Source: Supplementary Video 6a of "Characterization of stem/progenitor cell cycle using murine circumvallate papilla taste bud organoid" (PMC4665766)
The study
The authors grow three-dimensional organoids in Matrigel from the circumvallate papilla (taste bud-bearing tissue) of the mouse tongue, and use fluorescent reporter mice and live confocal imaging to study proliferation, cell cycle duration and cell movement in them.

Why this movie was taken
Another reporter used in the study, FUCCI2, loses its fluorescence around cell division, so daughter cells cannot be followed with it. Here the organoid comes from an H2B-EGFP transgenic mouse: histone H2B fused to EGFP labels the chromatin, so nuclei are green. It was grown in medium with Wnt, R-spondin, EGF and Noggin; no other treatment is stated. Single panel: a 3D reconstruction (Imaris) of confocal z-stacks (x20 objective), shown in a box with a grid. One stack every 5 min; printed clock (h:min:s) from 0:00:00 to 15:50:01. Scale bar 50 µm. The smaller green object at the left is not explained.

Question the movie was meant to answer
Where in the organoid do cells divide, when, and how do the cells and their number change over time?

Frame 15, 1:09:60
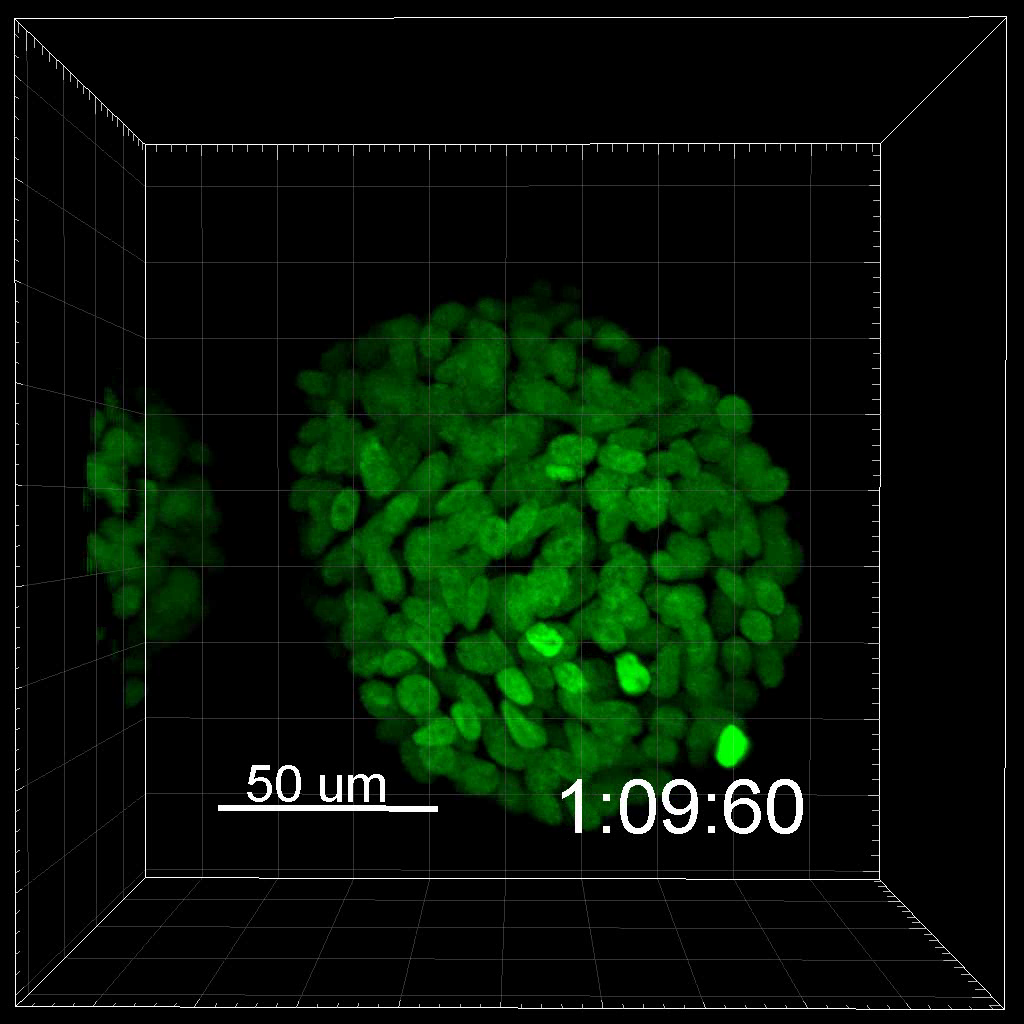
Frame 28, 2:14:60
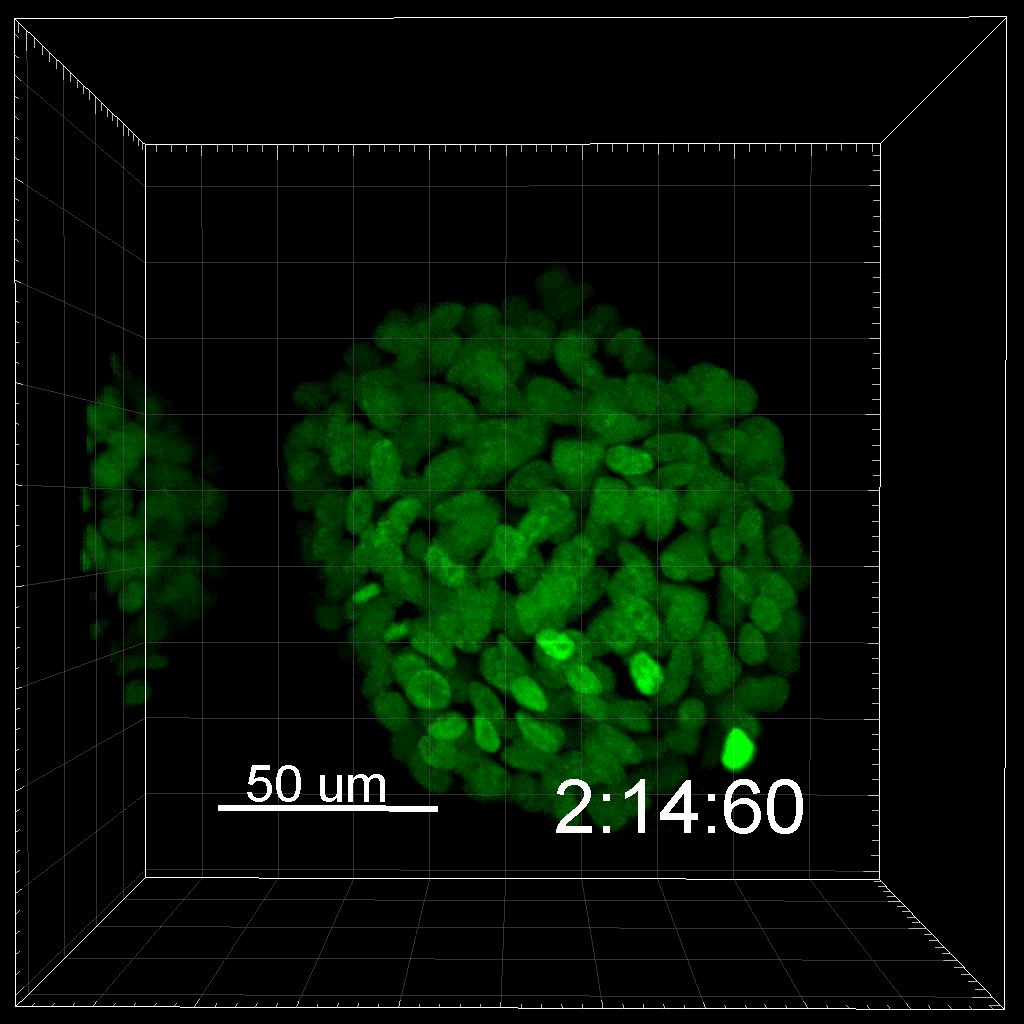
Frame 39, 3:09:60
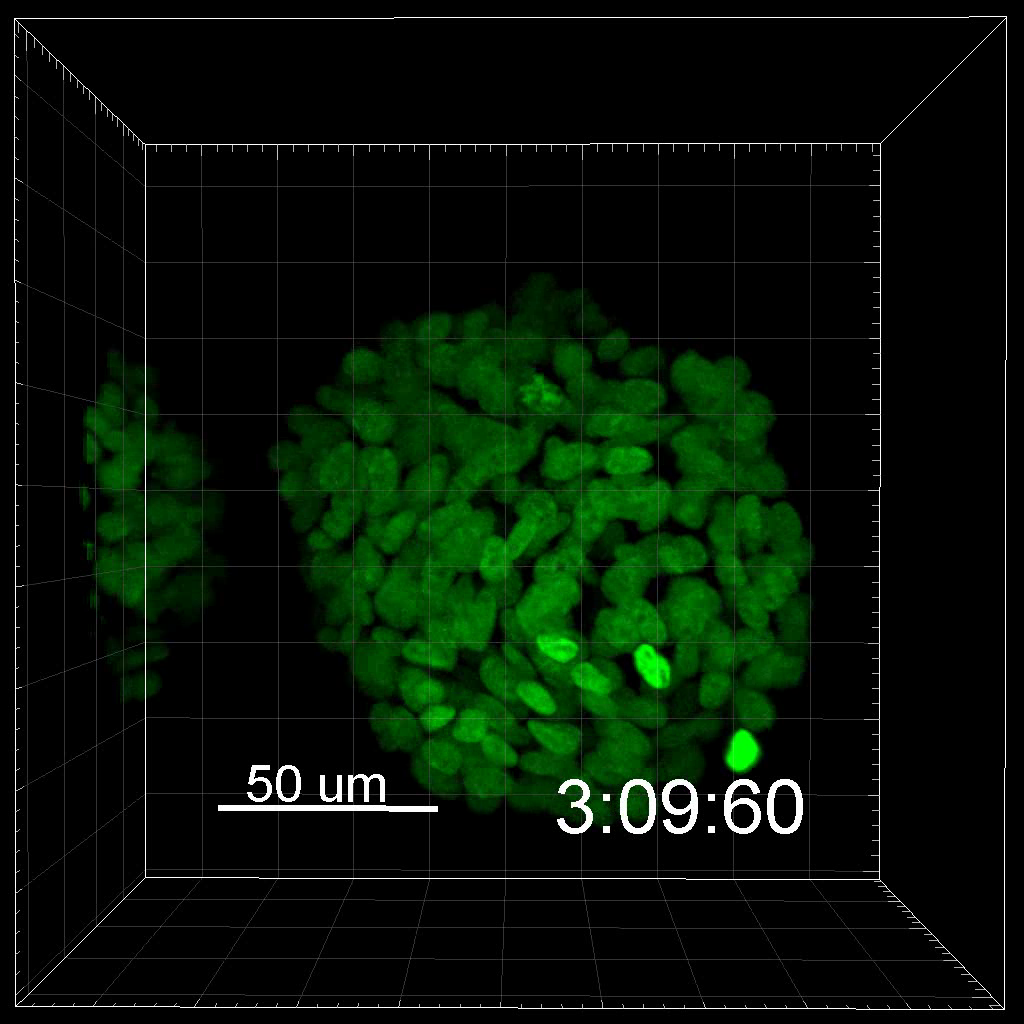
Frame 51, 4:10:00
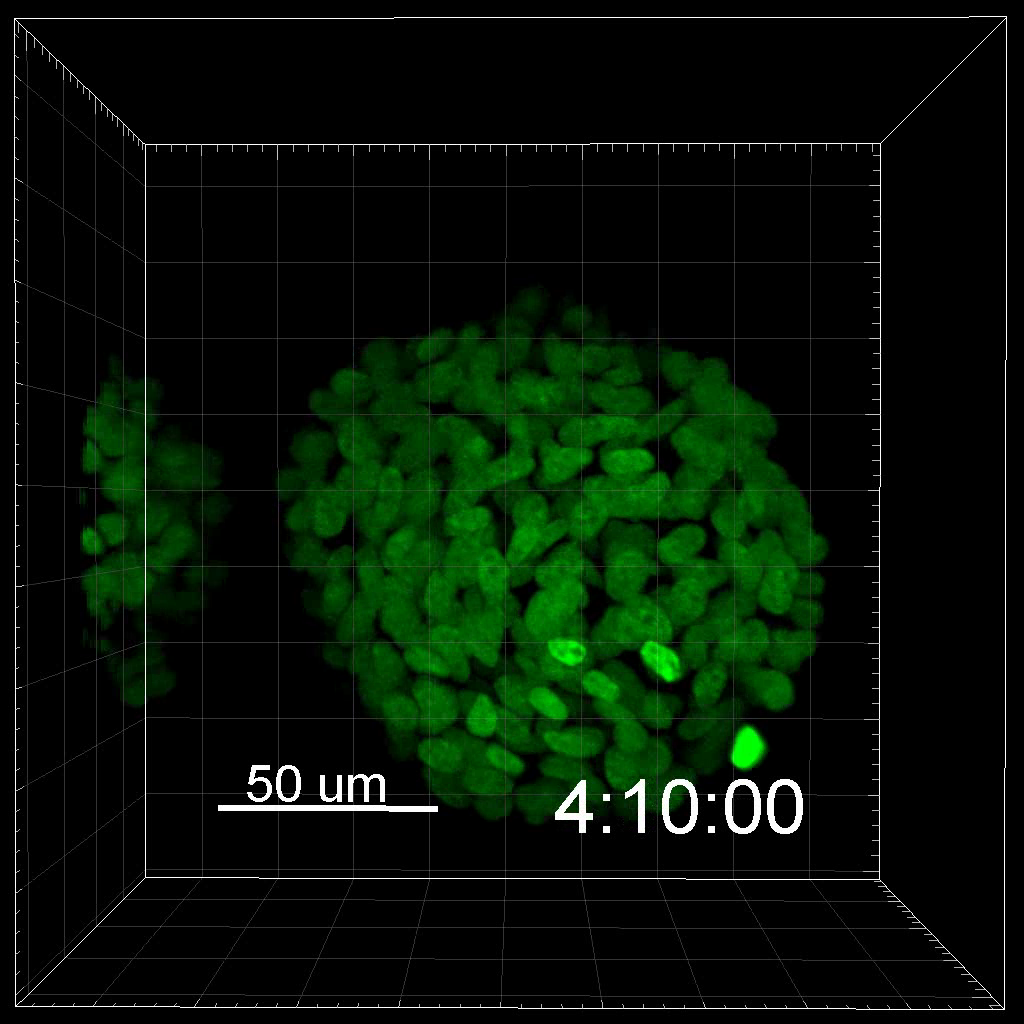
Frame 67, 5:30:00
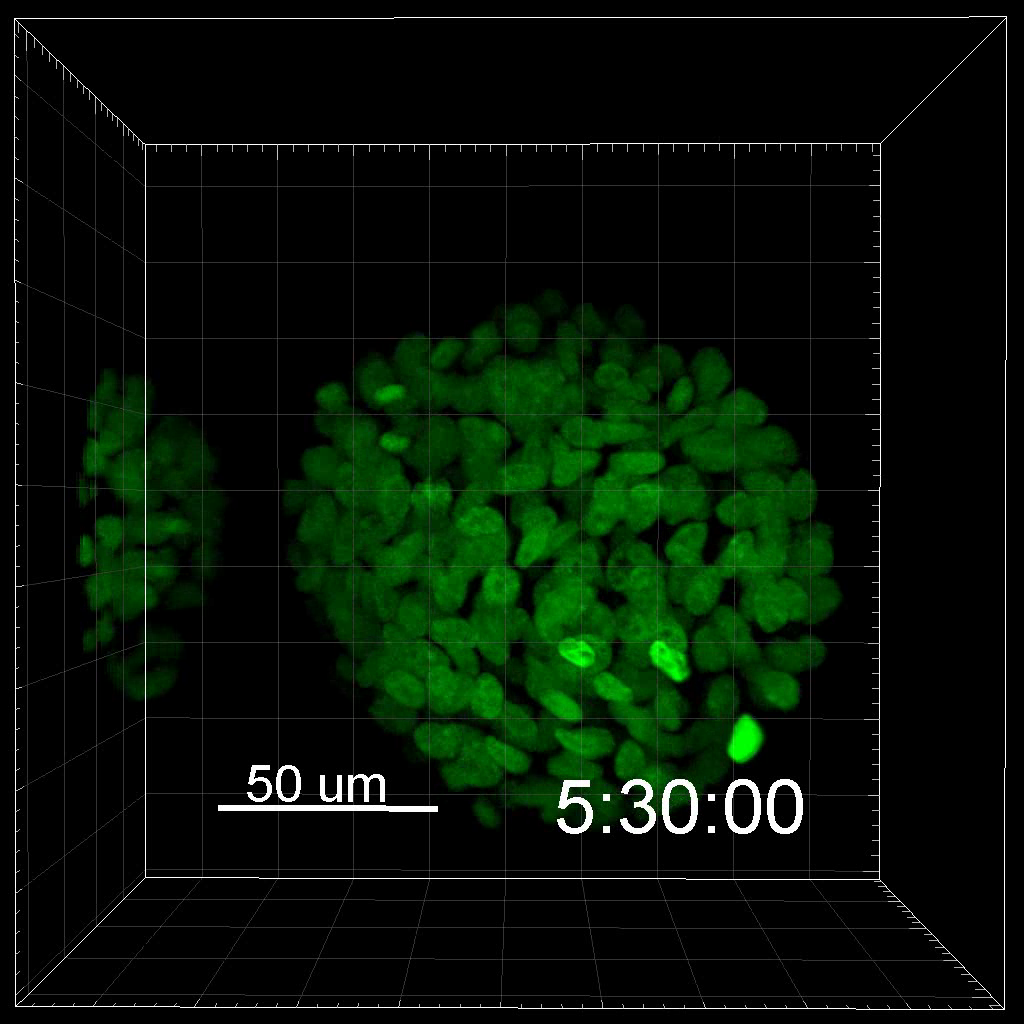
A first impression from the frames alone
Divisions are concentrated on the side facing the neighbouring organoid. Seen: many clear mitoses lie in the half facing the smaller organoid, including 2:14:60, 2:39:60, 4:55, 5:25, 6:20, 6:35, 7:20, 9:30, 10:35, 10:45, 14:05-14:30, 15:25 and 15:45. The opposite lower flank, whose nuclei are resolved at least as well, shows few. The notes discussed rim versus core but not this left-right asymmetry. Inference: cells facing the neighbour may receive more paracrine signal or different matrix mechanics, or the progenitors may form a regional patch; unequal imaging depth or a chance clone is also possible.

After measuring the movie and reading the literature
Divisions cluster on one side of taste organoid
In one taste-bud organoid 30 of 41 visible cell divisions fell on its left or upper-left half although nuclei were spread evenly; what causes this is untested, and two other organoids give no support to the idea that the neighbouring organoid does.

The tests that would decide the cause cannot be run on these files: isolated organoids, pairs at different spacing, true 3D positions, and progenitor or death markers. What follows is a count in one organoid.

The first reader saw divisions mostly on the side facing a smaller organoid and suggested that the neighbour might stimulate them. The asymmetry is in the pixels. Of 41 visible divisions, 30 lay left of centre, while nuclei split evenly (p=0.004); away from the midline it was 24 to 4, and both halves of the movie agreed. My first search was handicapped on the right, so I repeated it there without the box lines and with a wider crop, which can only work against the finding at the right rim. Test mitoses were then recovered at 96-100% on the left and 91-94% on the right.

Several measurements weaken it. Merging nearby divisions into single events takes the count from 26 of 37 (p=0.02) to 12 of 21 (p=0.66), depending on the linking distance. Leaving out the debris-bearing lower right gives p=0.09, and the upper half alone p=0.13. The side was chosen after looking, and only the near surface is shown.

The neighbour explanation is not supported. The mean offset points up-left, and the strongest feature is a lack of divisions at lower right, two where eleven are expected. Other blurred bodies surround the organoid. In the FUCCI2 movies, an organoid flanked by two close bodies shows no consistent side, and one without a comparable neighbour at its left becomes left-sided late in culture, at every threshold tried and without brighter nuclei on that side. That both one-sided organoids lean left leaves a shared imaging effect possible.

The best explanation, inferred and not shown, is that cycling cells occupy a patch of the outer layer opposite a mostly non-dividing flank. The source paper already places proliferation in the outer layer and mainly in budding regions, with faster cycles there. Its H2B-EGFP figures give one dividing cell, still images and size-dependent rates, with no map by side. Locally raised proliferation within an aggregate is also known from mammary cells in collagen. What is left as new is small: a one-sided pattern in one nearly bud-less organoid.

Verdict: observation confirmed in 1 organoid, with moderate strength; interpretation not supported; ordinary kind.

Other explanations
1. Neighbour signalling or matrix mechanics (first reader), about 0.07. Needed tests: isolated organoids, pairs at several spacings, medium transfer; none can be run here. For: excess is broadly on that side (17 in the facing quarter vs 11.4 expected). Against: direction is up-left; other out-of-focus bodies lie at lower left and right; Video 3a/3b, flanked at upper left and lower right, has no offset below p=0.16 in 24 sampled frames; Video 4a is left-sided with only a small blurred body at upper right.
2. Chance or a few dividing families, about 0.18. For: merged counts down to 12 of 21 (p=0.66), post hoc side, one organoid. Against: no extra space-time clustering; halves agree.
3. Imaging or rendering, about 0.15. For: left in both organoids that show an effect; no depth data; lower right has debris and the clock. Against: nuclei equal, injected mitoses nearly equal, 4a red signal even, 3a not left-biased.
4. Damage or death at lower right suppressing divisions: a variant of the main explanation, suggested by bright compact nuclei there; no marker.

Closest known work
Nearest: PMC4665766 (source, opened): same organoids, cycling cells concentrated in budding regions. Left as new: one-sided mitoses in one nearly bud-less organoid over 16 h. PMC8550756 (opened): MCF10A aggregates in collagen, about twofold more Ki67 in elongating areas and more divisions there, tied to polarised collagen; same idea of local proliferation within an aggregate, different tissue and matrix, and shape changes there. PMC7903752 (opened, passages): proliferation differs between pancreas organoids; passages seen do not map divisions within one. PMC11398401 (abstract opening only): model of spontaneous proliferation symmetry breaking.

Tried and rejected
First detector flooded by box lines and text; replaced. First crop cut the right rim and masks blocked about 12-21% of right-side test injections; redone, which added right-side and lower-left divisions. Automatic merging at 70 px fused separate divisions; sisters paired by eye. Cluster-level tests at all linking distances are reported. Folders not yet opened were refused by the viewer, then opened.

